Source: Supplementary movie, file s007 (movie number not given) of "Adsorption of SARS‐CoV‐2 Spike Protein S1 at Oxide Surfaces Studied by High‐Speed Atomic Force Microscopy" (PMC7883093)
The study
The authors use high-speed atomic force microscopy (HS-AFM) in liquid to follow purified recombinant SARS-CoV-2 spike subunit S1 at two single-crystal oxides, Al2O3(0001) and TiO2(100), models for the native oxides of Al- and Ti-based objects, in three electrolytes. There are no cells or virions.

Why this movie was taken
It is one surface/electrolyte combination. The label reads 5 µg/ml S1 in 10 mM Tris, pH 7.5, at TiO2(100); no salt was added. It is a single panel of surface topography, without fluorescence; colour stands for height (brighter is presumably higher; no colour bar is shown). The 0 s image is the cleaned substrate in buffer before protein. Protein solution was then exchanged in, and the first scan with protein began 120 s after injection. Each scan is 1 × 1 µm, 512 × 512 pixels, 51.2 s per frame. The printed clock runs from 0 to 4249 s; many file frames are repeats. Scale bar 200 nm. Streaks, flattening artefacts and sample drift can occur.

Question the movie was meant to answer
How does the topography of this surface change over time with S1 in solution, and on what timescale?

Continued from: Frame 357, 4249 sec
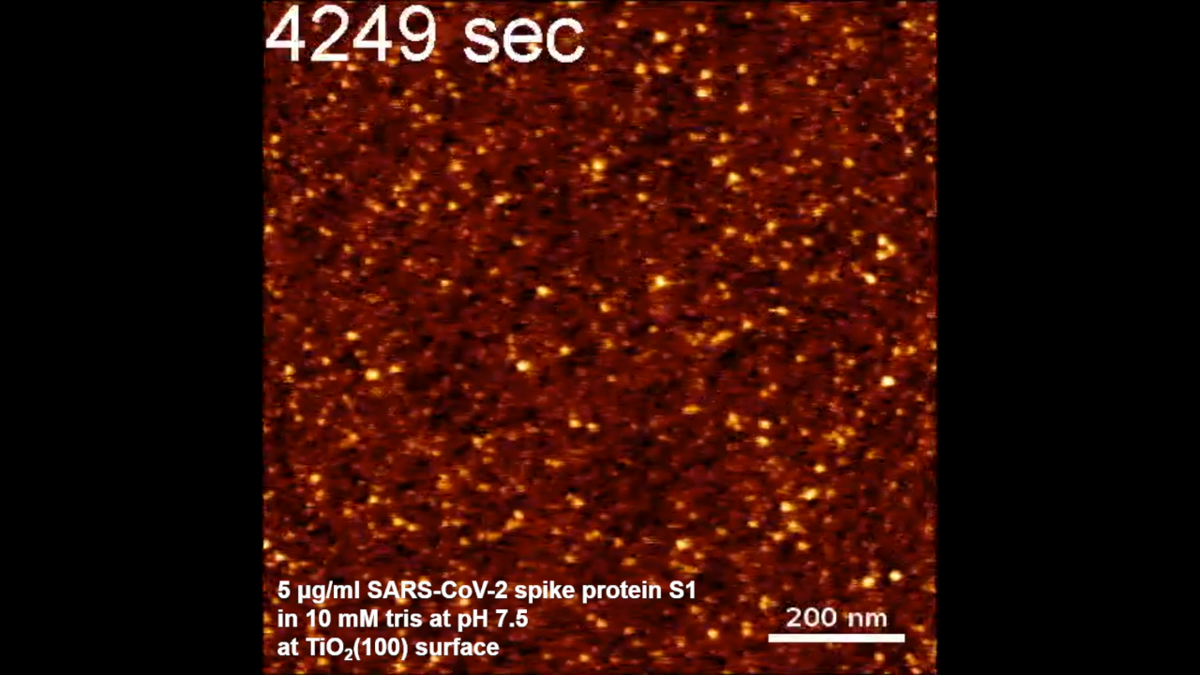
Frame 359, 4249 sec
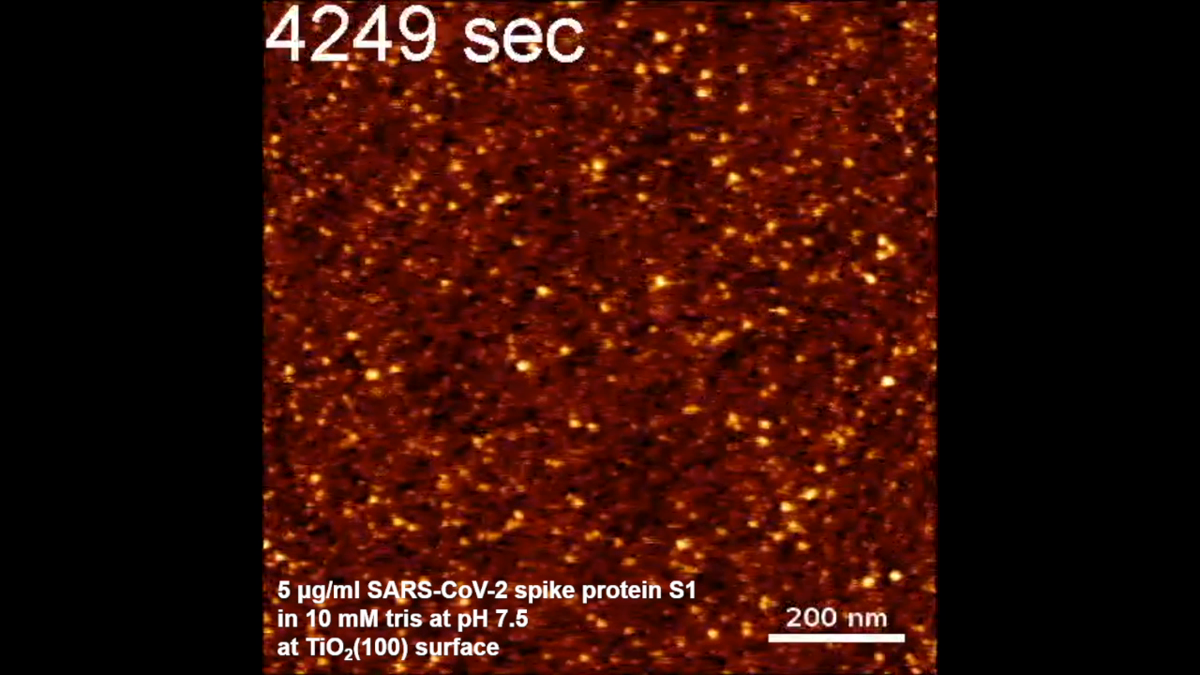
The S1 layer shows no new behaviour here, because the clock stays at 4249 s and every grain, gap and scan streak is the same. This is the last scan held on screen, not a further 51 s of observation, so the stillness is no extra evidence that S1 is firmly bound.

The conclusion therefore rests on the earlier scans: a dense but gapped S1 layer was present by the first protein scan, its gaps then closed over about half an hour, and a smoother layer with a slowly growing number of tall grains followed. Most tall grains stayed anchored for as long as they could be followed. Sample drift has carried nearly all of the first field out of view, however, so persistence over a full hour is known for only a few of them. Whether the gaps closed by S1 arriving from solution or by bound S1 spreading is still open.

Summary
S1 binds the TiO2(100) oxide quickly and then closes into a smoother, crowded film. Several weak contacts per molecule, probably charge, hydrogen bonding and dispersion forces, would explain why it seldom moves or leaves. The bare oxide at 0 s had only low, diffuse relief. By the first protein scan (clock 51 s, begun 120 s after injection), S1 already formed a dense, broken layer of grains and short strands, so the initial adsorption went unseen. The layer then kept changing: deep gaps fell from about 23% of the scan at 51 s to 18% at 256 s, 7% at 614 s and 3% by about 2000 s, and stayed there to 4249 s. S1 arriving from solution and fitting into gaps, bound S1 spreading, or both, would do this. Most tall grains kept their neighbours meanwhile. New deposits continued to appear, for example near 563, 1229, 1689, 2048, 2713 and 4045 s. After about 1000 s clear additions far outnumbered clear losses, so the number of tall grains rose by about a quarter between 2099 and 4147 s.

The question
The topography changes in three stages. Bare oxide becomes a rough S1 layer within two to three minutes of injection, at a rate that was not captured. The layer then smooths: half of the gap loss is over about six minutes after the first protein scan, and nearly all by about 2000 s. Lastly the gaps hold steady while occasional tall deposits are added. The decline is gradual and grains do not broaden, so neither a display jump nor a blunting tip explains it well. The companion movies, shown in the same way, support this. S1 on Al2O3(0001) with 165 mM NaCl starts sparse and becomes rougher, and on Al2O3 in the same Tris buffer deep gaps shrink only from 37% to 17% over 83 minutes. All three TiO2 films smooth, to about 5% gaps in 165 mM NaCl and more slowly than here, which suggests that both oxide and salt matter. Without a height scale, filling and spreading cannot be separated. Drift also limits the tracking: of the tallest grains at 1280 s still in view at 4147 s, about three quarters were found again, but only 14% of the 256 s field remained in view by the end.

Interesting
First, tall grains persisted for many minutes while their tails came and went, as at mid-field between 1484 and 1894 s. S1 may have a firmly held base with weaker outer protein. My confidence is low to moderate, since the tip could drag loose parts and some tails came and went with periodic refreshes of the video picture. Varying tapping force, or leaving areas unscanned, would test this.

Second, tall deposits kept arriving on an almost closed film, with few clear losses. They may be small aggregates from solution or S1 stacking on bound protein. I am moderately confident that they are real, because they appear within one scan and last, but not of their source. Comparing deposit positions with random placement, and using S1 freshly cleared of aggregates, would help.

Third, the closing gaps could mean that S1 flattens on the oxide, which might alter its receptor-binding domain, or simply that more S1 arrives. I am fairly confident that the gaps closed, but not of the cause. Calibrated heights and a switch to protein-free buffer after the first scan would separate the two: spreading should continue, filling should stop. Bound mass from a quartz crystal microbalance, plus ACE2 or antibody binding over time, would show whether the protein stays functional.

